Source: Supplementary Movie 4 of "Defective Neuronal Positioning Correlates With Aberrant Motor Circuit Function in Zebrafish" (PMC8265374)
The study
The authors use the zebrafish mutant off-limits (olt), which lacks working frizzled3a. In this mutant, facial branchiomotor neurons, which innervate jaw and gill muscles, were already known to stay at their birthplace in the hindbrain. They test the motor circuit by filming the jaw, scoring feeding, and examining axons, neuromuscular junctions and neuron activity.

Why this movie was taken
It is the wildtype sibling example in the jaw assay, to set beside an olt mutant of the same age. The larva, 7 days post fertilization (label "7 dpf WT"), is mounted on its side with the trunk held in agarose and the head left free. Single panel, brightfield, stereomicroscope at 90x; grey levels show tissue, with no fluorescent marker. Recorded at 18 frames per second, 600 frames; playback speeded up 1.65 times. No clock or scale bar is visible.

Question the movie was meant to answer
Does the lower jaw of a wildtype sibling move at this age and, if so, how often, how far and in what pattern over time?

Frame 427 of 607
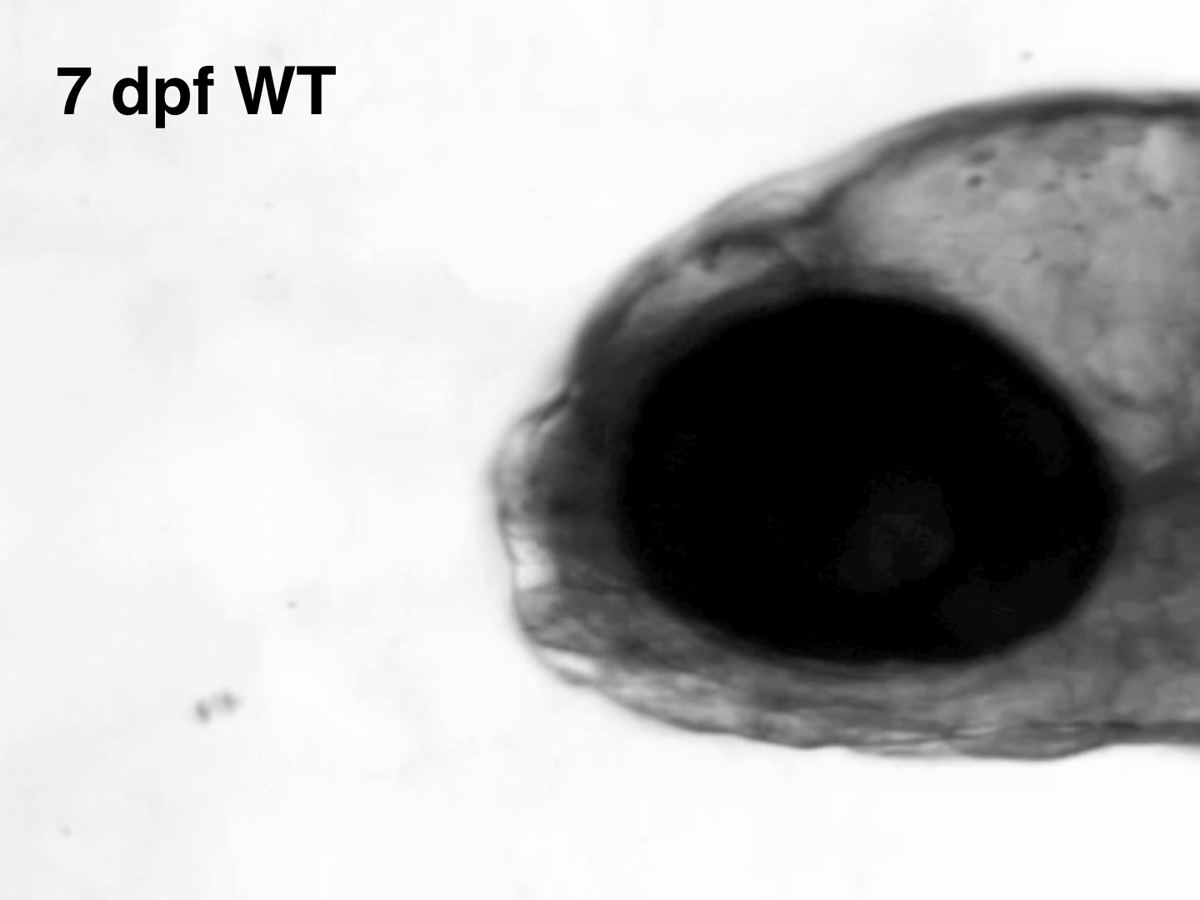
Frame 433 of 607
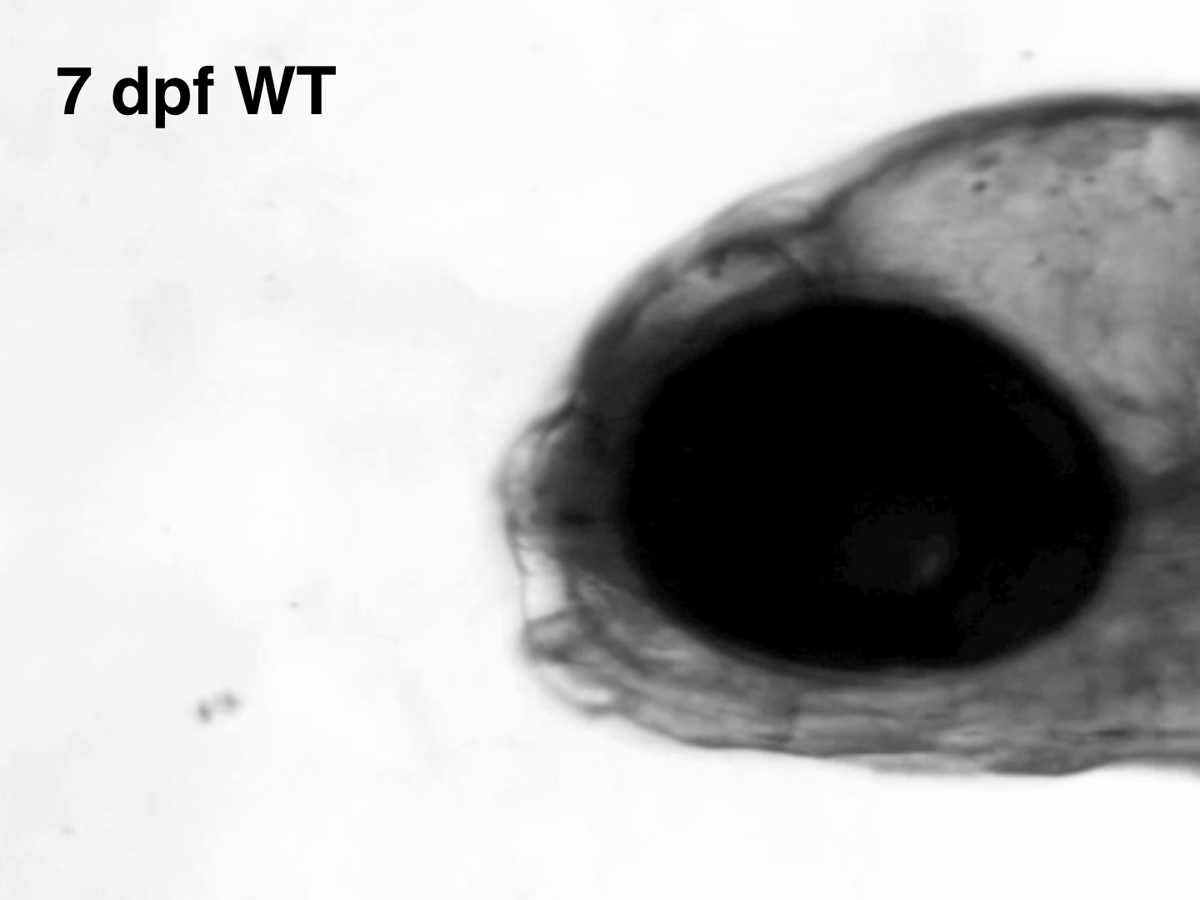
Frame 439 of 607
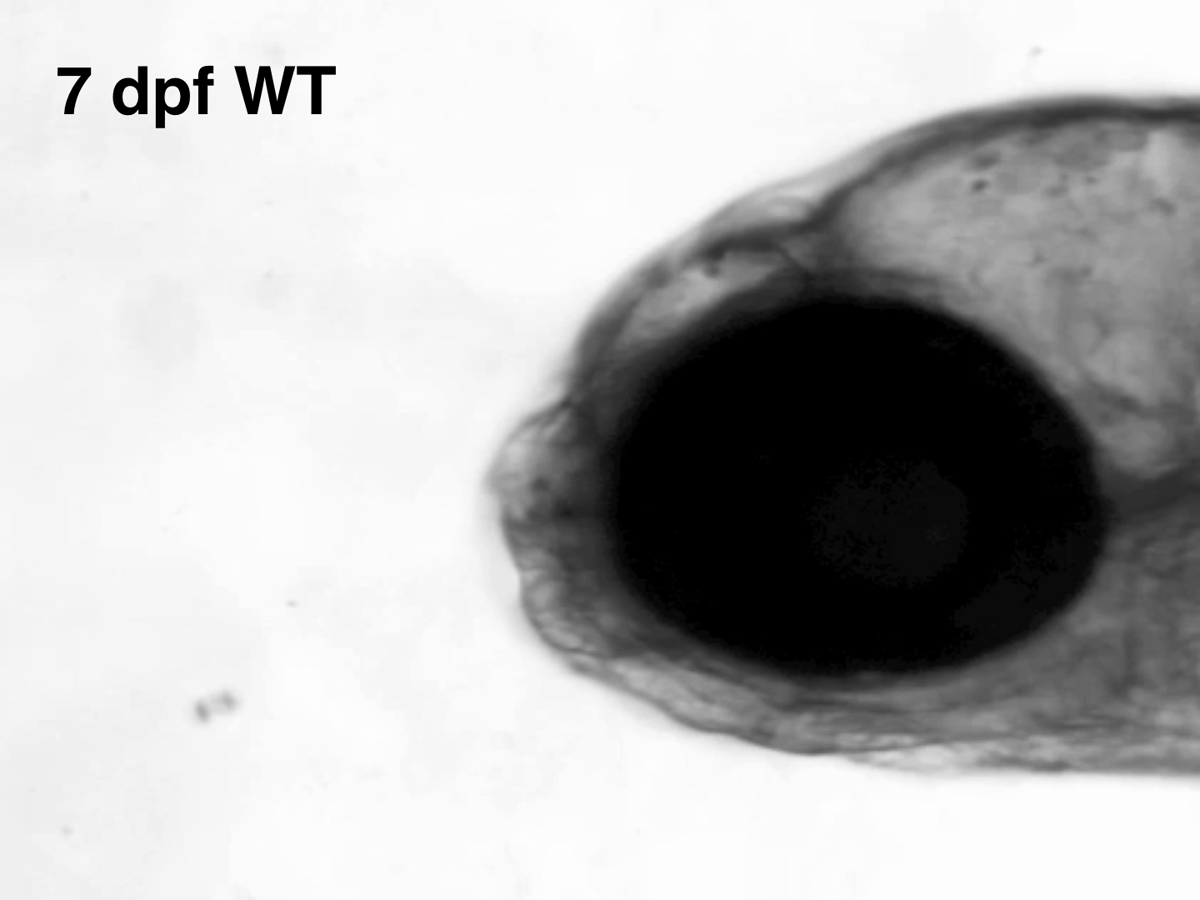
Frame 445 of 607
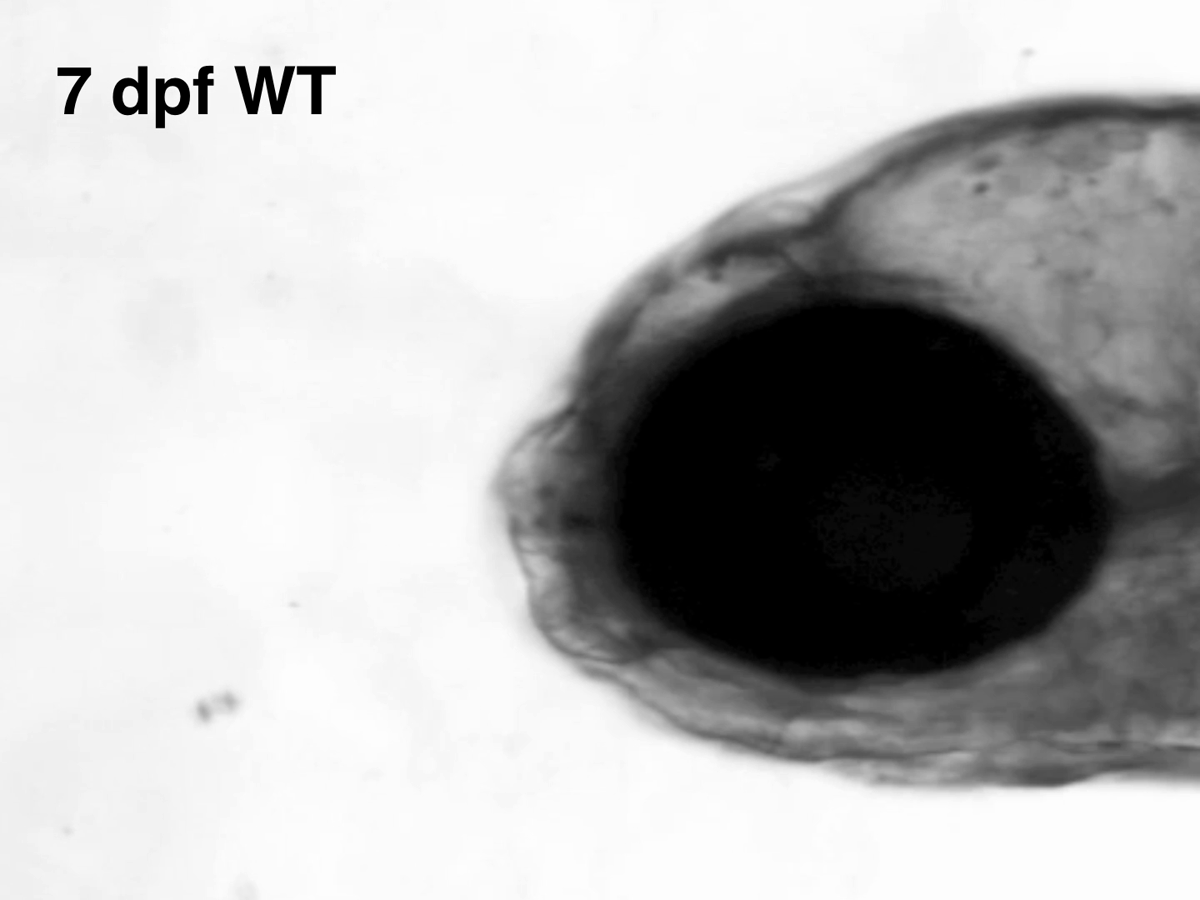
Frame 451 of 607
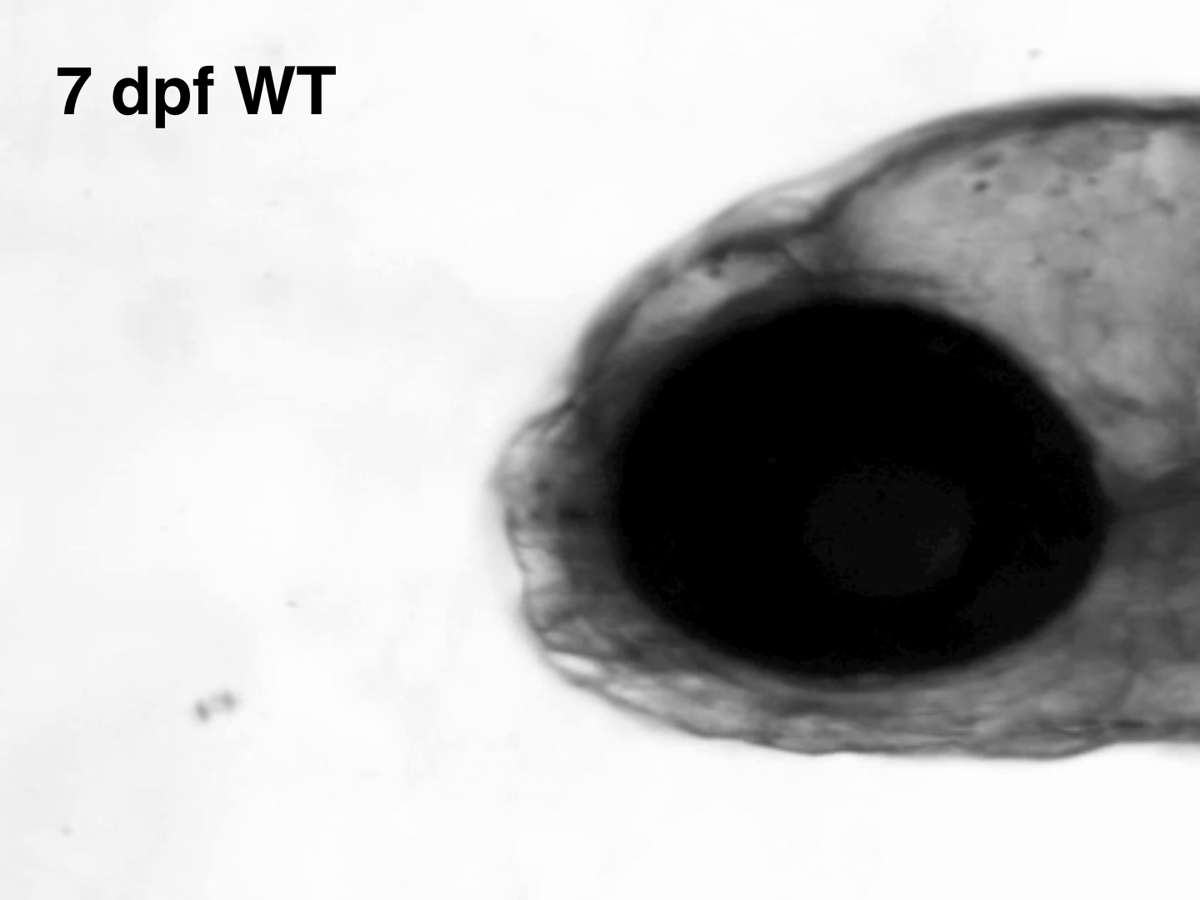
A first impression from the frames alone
One exceptional hyoid episode: two strong floor lifts with a downward head pitch. Seen: at frame 427 the floor is drawn up almost flat under the eye (about 7% of eye length, the most in the movie) with only a moderate gape. One picture later (433) the gape is among the widest, the floor has partly dropped and the snout and braincase have tipped down. The jaw shuts (439), the floor fills (445), rises again by about 6% (451) and falls as the mouth reopens (463). Other strokes show one modest lift and no comparable head pitch. Established: the protractor hyoideus raises the hyoid and lowers the jaw, while the hypobranchial sternohyoideus retracts and lowers the hyoid. Inference: this may be a separate motor act, such as a swallow, a cough-like clearing of the mouth, a feeding-like strike or a struggle, rather than a strong breath. Part of the apparent lift may be the head's own rotation.

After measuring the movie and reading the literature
A larva lifts its mouth floor unusually far
Once in about 33 seconds of filming, one restrained 7-day-old zebrafish drew up the floor of its mouth more than twice as far as in any other picture, just as its head shifted to a new lasting position, but the published movie shows too few pictures to tell a struggle from a mouth-clearing or feeding act.

The cause of this event cannot be tested here: the trunk is out of view, nothing reports muscle or nerve activity, and the movie keeps about 101 pictures, one per third of a second.

A wildtype zebrafish larva, seven days old, opens and shuts its mouth repeatedly with its trunk held in agarose. The first reader picked one episode in which the mouth floor rose unusually far, twice, as the head moved. The episode is real, once in this one larva. Measured from the braincase, the floor rises by 6.6 and 7.8% of eye length in two pictures, and by no more than 2.9% in the 94 pictures outside the episode. A running baseline lowers the peaks to 5.0 and 7.0%, against 2.8% for ordinary strokes, and the pictures between the peaks then overlap the ordinary range. The reader's proposed refutation, that rotation makes the lift, fails: correcting for the head leaves both peaks outlying, and the background does not jump vertically.

The claim that no other stroke tips the head is wrong. Ten similar brief tips come before the episode and five after. They are not tied to every gape, since three wide gapes lack a full tip. What is exceptional is a lasting step: the braincase drops 7.75 px as the episode starts, against 1.49 px at most elsewhere, and the eye is displaced at the same time.

I favour an attempted swim or struggle with strong compression of the mouth floor, at about 45%. The larger second lift, over a second later, counts against a single jerk. A mouth-clearing or feeding-like act is the main rival. At five days, Video 2 shows one huge blurred gape followed by a raised floor, though its later head offset is within its earlier range. An extreme ordinary stroke remains possible. The one other seven-day wildtype, Video 3, cannot settle this because its mouth floor runs off the frame in most pictures; I withdraw my earlier use of it. The other three movies do not show the double lift; the olt mutant reaches 3.8% with a still head.

The source paper scores downward jaw deflection in a window at the jaw tip. Its text passages and all jaw-assay figures that I opened contain no floor lift or head step. The nearest paper opened describes irregular larval buccal movements synchronised with fin movements. What is left as new is one unusual event in one animal, a lead for the original 18 frames per second recordings.

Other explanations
1. Mouth-clearing (cough-like), swallow or feeding-like act that itself jolts the head, about 30%. FOR: gapes before and after the lifts; 1 event in Video 2 (pictures 511-515) shows a huge blurred gape, floor down >10% of eye length, then floor median changing from +0.6 to -1.5%. Such a gape could fall unseen between pictures here. AGAINST: no deep depression, particle or flow is seen; in Video 2 the later eye offset is only 0.5%, within its earlier range of 0.8%, so a lasting head shift there is weak.
2. Extreme of the ordinary stroke, about 20%. FOR: about 3 pictures/s against a stroke rhythm near 1.35 Hz in Video 3, so peaks can be missed; local-baseline correction narrows the gap (5.0 and 7.0 against 2.8%); Video 3 single columns show lifts to 4.3% anteriorly, and clipping prevents a full comparison. AGAINST: nothing outside the episode exceeds 2.9% here; at one far posterior column (0.63 eye lengths behind eye centre) Video 3, 1% clipped, lifts at most 1.8%, while this movie reaches 8.7 and 10.3% in the episode, though also 5.1% outside it.
3. Geometry (pitch, roll, refocus, stage), about 5%. In-plane pitch and stage jump were tested and fail; transient roll is made unlikely, not excluded, by the steady dorsal outline.

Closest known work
Nearest opened: PMC9923008 (passages): larval buccal movements are irregular early and synchronised with pectoral fin movements. Same: irregular mouth strokes tied to other motor output. Left as new: one oversized two-peak floor lift with a lasting head step, in one larva.
PMC12537788 (passages): suction events by particle flow in immobilised free-mouth zebrafish; differs: no mouth-floor or head measure in passages read.
PMC7240303 (passages): hyoid displacement in strikes of larval sea bream; differs: species, free-swimming, depression rather than lift.
PMC3675323 (passages): jaw protrusion coordinated with trunk bends in juvenile zebrafish strikes; differs: free prey capture.
Abstracts only: PMC7750989 (catfish swallowing), PMC2270811 (zebrafish hyoid muscles).

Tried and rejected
Withdrawn on recheck: 'Video 3, 42 lifts, none above 2.0%', because floor clipping diluted it. Also withdrawn: a one-to-one link of gape to snout tip, since wide gapes at 35, 173 and 193 lack a full tip; a clear lasting head shift in Video 2; and 'no lift of seven pictures is ordinary', since intermediate pictures overlap ordinary strokes after local-baseline correction. In Video 5 one large lift (459) follows a visible gape at 453, the other (319) does not.
Grey threshold 170 jumped between skin layers by up to 40 px; replaced by 225 averaged over 260 px. Rotation as sole cause, stage jump, and eye saccade alone (eye jumps at 211 and 605 come without a large lift) were rejected. Dorsal outline failed in Video 5 (flat zero); its eye position was used. Searches on cough, swallow and swim-jaw coordination gave no direct match.

